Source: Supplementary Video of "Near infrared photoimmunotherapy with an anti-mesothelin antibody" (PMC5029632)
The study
The authors test near infrared photoimmunotherapy, in which an antibody carrying a light-absorbing dye binds target cells that are then exposed to near infrared light. The antibody is hYP218, against the cell surface protein mesothelin, and the dye is IR700. Target cells are A431/H9, a human epidermal carcinoma line (A431) stably expressing human mesothelin.

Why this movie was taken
It is part of the in vitro test of the treatment. Cells on cover glass bottomed dishes were incubated with hYP218-IR700 (3 µg/ml) for 6 h at 37 °C, washed, and viewed on an Olympus BX61 microscope. The movie is a single grey panel that looks like differential interference contrast (DIC), with no fluorescence channel; a cluster of four cells is in view. There are 500 frames. Frame interval, total duration, light dose, when the light was on, and scale are not stated, and no clock or scale bar is printed.

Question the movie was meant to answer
Does the appearance of antibody-dye-labelled cells change with near infrared light exposure, and if so how and when?

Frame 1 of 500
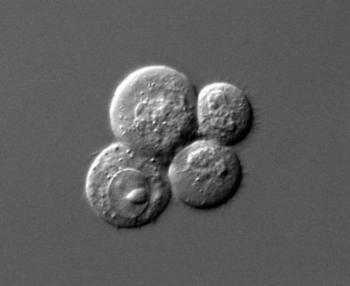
These four A431/H9 carcinoma cells carry human mesothelin, a GPI-anchored protein on the outer leaflet of the plasma membrane. After six hours with hYP218-IR700 they should hold the antibody-dye at the surface, with some probably internalised, though DIC shows refractive-index gradients and cannot locate it. An intact cell holds its volume by pumping out sodium against the osmotic pull of its trapped macromolecules, while the actin cortex supports the membrane. In other work, near infrared light changes IR700 chemically and damages the membrane it is bound to; water then enters and the cell swells, blebs and bursts. The experiment asks whether that happens here, and how fast.

For now all four cells have continuous outlines and structured interiors, so none has visibly ruptured. They are rounded rather than spread like typical adherent A431 cells, and fine processes, probably retraction fibres or filopodia, fringe the outer edges of some. One cell shows a sharply bounded nucleus with a large nucleolus, and granules, likely vesicles and other organelles, fill the cytoplasm around it. The largest cell has a smooth, organelle-poor zone along one side, which could be ordinary peripheral cytoplasm or early swelling. Whether light is already on is unknown, so this is a reference state, not a proven untreated baseline.

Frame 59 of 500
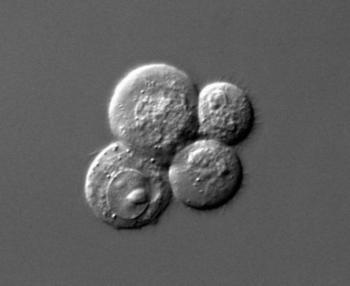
The cells are still holding together as closed, osmotically regulated bodies, with at most the beginning of slight swelling. The outer margins of the cluster creep outward by roughly one to two percent of a cell diameter, most clearly around the free edge of the largest cell, and the prominent nucleus in its neighbour is about two percent wider. The drift is gradual and shared by all four cells, which would fit a little water entering through membranes that have begun to leak ions. A small focus change or slight settling could look the same, so I hold this loosely.

No cell bursts or forms a distinct bleb, and the fine surface processes persist, so the membrane and its cortical support remain intact at this resolution. One corner of the nucleus-bearing cell's lower margin begins to jut out slightly more than the margin beside it, too little to interpret yet. Granules in the largest cell shift and some lose definition, probably through ordinary organelle motion or movement out of focus. Its smooth peripheral zone has barely widened, which weakens the idea that it was a rapidly growing swelling.

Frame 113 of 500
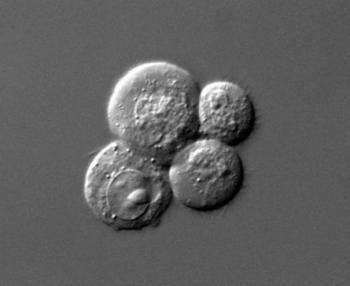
The cells are still taking on volume slowly, and swelling is now a better explanation than a focus change. The largest cell's free margin moves outward by another one to two percent of its diameter, and its smaller neighbours gain a similar fraction of theirs. The granules and nuclear outlines stay recognisable and nearly in place, so the cluster is not simply drifting. The advance is gradual, with no sudden step, as expected if a modest ion leak is drawing in water faster than the pumps can correct it. That leak is inferred, and whether light is driving it remains unknown.

The largest cell's smooth rim widens slightly while its organelles stay central, probably because water is diluting the peripheral cytoplasm. The prominent nucleus also enlarges a little, to about three percent wider than at the start, as a nucleus would if it shared water with a diluting cytoplasm. The surface processes persist, so membrane folds could still be supplying area without stretching the bilayer. A small knob on the nucleus-bearing cell's lower margin becomes clearer, possibly a ruffle or early bleb. No cell has ruptured.

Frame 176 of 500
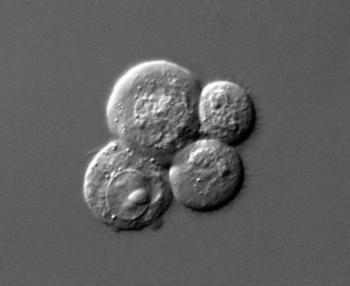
The cells are still gaining volume, but more slowly: the free margins of the largest and nucleus-bearing cells advance by only about one percent of a cell diameter, mostly in the first half of this interval and with no abrupt step. Water entry is probably still slightly outpacing ion export, although such a small advance alone cannot exclude a slight focus change. The rate is falling rather than rising, so the movie gives no sign yet of runaway membrane failure.

The knob on the nucleus-bearing cell's lower margin becomes rounder and reaches about two percent of a cell diameter farther out, more than twice the advance of the margin beside it. That local growth fits a small bleb, where membrane has lifted from the cortex, better than general swelling, though a soft-edged ruffle remains possible. This cell's nucleus keeps its sharp border but is now about five percent wider than at the start, so nucleus and cytoplasm are probably taking up water together. Fine processes persist, and no cell has burst.

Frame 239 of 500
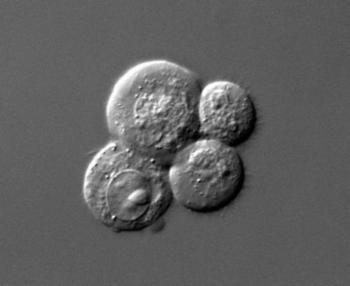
The cells have nearly stopped gaining volume. The free margins of the largest and nucleus-bearing cells stay within a fraction of a percent of their earlier positions, and the lower neighbour gains at most a trace. Ion entry and export are probably close to balance, or cortical tension is resisting further expansion. A membrane with large open holes should not settle this way, so any leak is still small. Without a known frame interval or light timing, I cannot say whether this is recovery or a pause.

The clearest local change is the knob on the nucleus-bearing cell's lower margin, which reaches another two percent of a cell diameter outward as a smooth, rounded lobe while the margin around it barely moves. Growth that continues while bulk swelling pauses favours a slow bleb over a ruffle, and suggests a weak spot in the membrane-cortex attachment rather than rising pressure alone. The nucleus and nucleolus hold their size, the lower neighbour's granules keep their arrangement, and surface processes persist. No cell has burst.

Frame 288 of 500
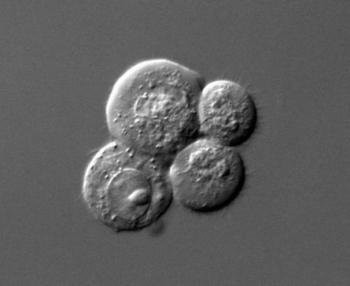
The nucleus-bearing cell's bleb keeps growing while bulk swelling stays slow. Before the view changes, its tip has already moved almost three percent of a cell diameter farther out, and the largest cell's shoulder beside its small neighbour has begun to fill, so membrane is yielding locally although the main margins gain only about one percent.

Near the end, over about ten frames, the interior detail of all four cells changes together: granules sharpen in the largest cell's formerly smooth lower rim, organelle texture rearranges in both smaller neighbours, and the nucleolus looks smaller. Interiors of the two larger cells now resemble the opening frames more than those just before, so this is best read as a return to an earlier focal plane, not a rapid light-triggered change in the cytoplasm. It also gives a fair test of swelling: in a plane like the opening one, the largest cell's margins still stand about three to six percent of its diameter farther out and the prominent nucleus is about five percent wider, so earlier expansion was not merely focus. The bleb looks blurred in this plane, which suggests it sits at a different height from the nucleus. Nuclear borders and fine surface processes persist, and no cell has burst, so gross membrane failure has not begun.

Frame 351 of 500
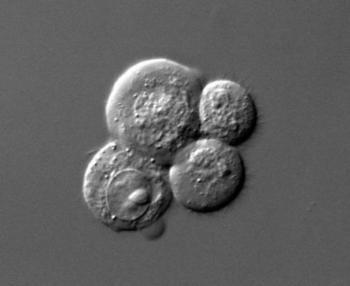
The nucleus-bearing cell carries a true bleb: its lobe is smooth, round and granule-free, and reaches about three percent of a cell diameter farther out over this interval. That is the shape expected where membrane has come off the actin cortex and pressure fills it with cytosol. It grows throughout; it looks smudged early and crisp late because the focal plane returns, in small steps around frames 308 to 328, to where it was before the last shift. A single bleb can also form in an unexposed cell.

Bulk swelling has slowed but not stopped. Comparing similar planes before the earlier shift and after this return, the largest cell's free margin stands about one percent of its diameter farther out and the lower neighbour is about one percent wider. The largest cell's shoulder beside its small neighbour also begins to trail into a soft, blurred tip, possibly a second local bulge. The fading of its central boundary and granules comes with the change of plane, so it says little about its nucleus. The prominent nucleus keeps its border, fine processes persist, and no cell has burst.

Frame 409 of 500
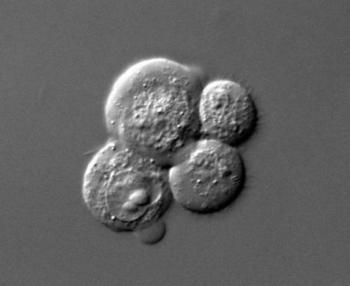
The bleb on the nucleus-bearing cell is persisting and enlarging. Its rounded tip moves outward by about five percent of a cell diameter and its edge becomes crisp, while the lobe stays smooth and free of granules. In other cells a bleb typically expands for 10 to 30 seconds, then retracts over one to two minutes as a cortex reforms beneath it (PMC4632591). This one shows no retraction, so its cortex has probably not regained control, though without a frame interval I cannot call it abnormally long-lived.

The largest cell is now bulging too: its shoulder beside the small neighbour extends into a soft, organelle-free knob, probably a second bleb lying outside the focal plane. Whole-cell swelling continues slowly, by about half to one percent of a diameter at the largest cell's free margin and about one percent across the lower neighbour, while the nucleus-bearing cell's body scarcely widens. Early in the interval, around frame 370, the prominent nucleus begins to lose its sharp upper border, a second nucleolar lobe becomes clearer, and a granule appears in the lower neighbour. Changes this shared favour a focus shift over nuclear damage. Fine processes persist and no cell has burst, so any membrane injury is still local or sublethal.

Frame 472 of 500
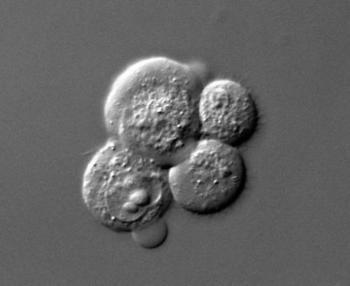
The membrane is bulging further in more than one cell, and whole-cell swelling has picked up again. The nucleus-bearing cell's bleb steadily widens and its tip reaches about five percent of a cell diameter farther out, still smooth, granule-free and without retraction. Pressure is probably pushing cytosol into membrane that actin has not re-anchored.

On the largest cell, the blurred knob beside its small neighbour grows larger and rounder, which strengthens its reading as a second bleb above or below the focal plane. A smooth, organelle-free area between the largest cell and the lower neighbour also becomes fuller, perhaps another bulge, though I cannot tell which cell owns it. Bulging at several sites fits spreading membrane or cortical injury better than one chance bleb, but cannot show that light caused it.

The largest cell's free margins gain about one percent of its diameter and the two smaller cells widen by about one percent, while the nucleus-bearing cell's body stays nearly constant. Its pressure may be relieved into the bleb. Its nucleolar lobes separate more clearly, possibly through focus. Surface processes persist, and no cell has burst.

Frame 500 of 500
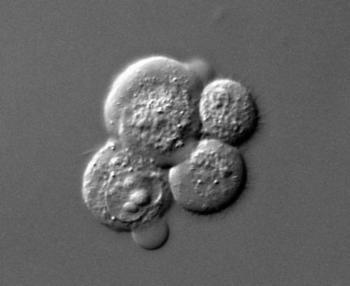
The cells end the movie swollen and blebbing but unburst, with their membranes still yielding at weak spots. The nucleus-bearing cell's bleb gains another two percent of a cell diameter in only 28 frames, still smooth and granule-free, and the largest cell's blurred knob creeps outward by a similar amount. Per frame, the bleb is now advancing about twice as fast as in the first half of the movie. Neither bulge retracts, so cytosol is probably still being pushed into membrane that lacks a contractile cortex. The smooth area between the largest cell and the lower neighbour also keeps filling slightly, so a third bulge there remains possible.

The largest cell's free margins and the smaller cells still edge outward by about half a percent of a diameter, while fine surface processes and granules persist and no cell abruptly loses its contents. Cells treated with other IR700 antibodies swell and form blebs that enlarge and merge before rupture, within minutes of light (PMC5732807), and this sequence resembles their early stage. That work also cites rapid loss of filopodia after treatment, which is not seen here. Without a known light-on time or an unlabelled or unlit control, this movie cannot establish the cause, and DIC alone cannot show whether the membranes are already permeable or the cells will die.

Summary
A431/H9 cells display mesothelin on the plasma membrane, where hYP218-IR700 should be bound. Ion pumping keeps cell volume steady and the actin cortex restrains the membrane; if the membrane leaks ions, water enters and weak spots can bulge. The cells start rounded and unruptured (frame 1). Swelling is fastest up to frame 113, slows by 176, nearly stalls around 239, then resumes slowly after about 288 and continues to the end. The largest cell's free margins finish six to ten percent of its diameter farther out, the two smaller cells widen by about six percent, and the nucleus-bearing cell's body by only two to four. Its nucleus widens by about five percent by frame 176. Interior detail shifts in all cells just before frame 288 and shifts back by about 328, so this is refocusing. A knob on the nucleus-bearing cell, just detectable at 59 and clear at 113, grows without pause into a smooth bleb by 351, and ends about two fifths as wide as the cell. The largest cell's shoulder becomes a blurred knob by 409 and enlarges to the end. All four cells remain unburst at frame 500. Real times are unknown.

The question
The movie answers this partly. Appearance does change: the cells swell modestly (compare frames 1, 113 and 288), one forms a persistent, steadily growing bleb and another a probable bleb (frames 351, 409, 472 and 500). That sequence fits the swelling and blebbing reported for IR700 phototherapy in other cells, which there ends in rupture within minutes of light (PMC5732807). The movie does not show that near infrared light caused it, because light-on time and dose are unstated and there is no unlit or unlabelled control. "When" can be given only in frames. No rupture occurs, and DIC cannot show membrane permeability or death. Swelling and bleb growth are well supported, since both hold when similar focal planes are compared; the late interior changes are not, because focus changes too.

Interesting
1. The bleb grows continuously, even while bulk swelling nearly stalls around frame 239, and advances about twice as fast per frame late on. Its membrane may have failed to rebuild a contractile cortex. I am confident of its persistence and growth, not of the mechanism. Imaging labelled actin, ezrin and myosin II with known timing, with and without light, would test it.

2. Response differs between cells: the cell with the largest bleb widens least in its body, while the two smaller cells, which keep their fringe of fine processes and form no clear bleb, continue to widen. A bleb might relieve pressure, or the cells may differ in antibody load, membrane reserve or cortical strength. A smooth area between the largest cell and the lower neighbour may be another bulge of uncertain owner. Confidence is moderate for the difference and low for its cause, with only four cells. Measuring IR700 fluorescence per cell before illumination, then scoring volume and blebbing across many cells, would test it.

3. The prominent nucleus enlarges along with its cell and stops when cell swelling pauses, and it is still about five percent wider when the plane returns near its starting view at 288. It probably shares water with the diluting cytoplasm. Confidence is moderate for that early growth. Its broader, fainter contour and two-lobed nucleolus by frames 409 and 500 are more likely a different focal plane. Confocal stacks with a nuclear envelope marker and a permeability dye would separate these.

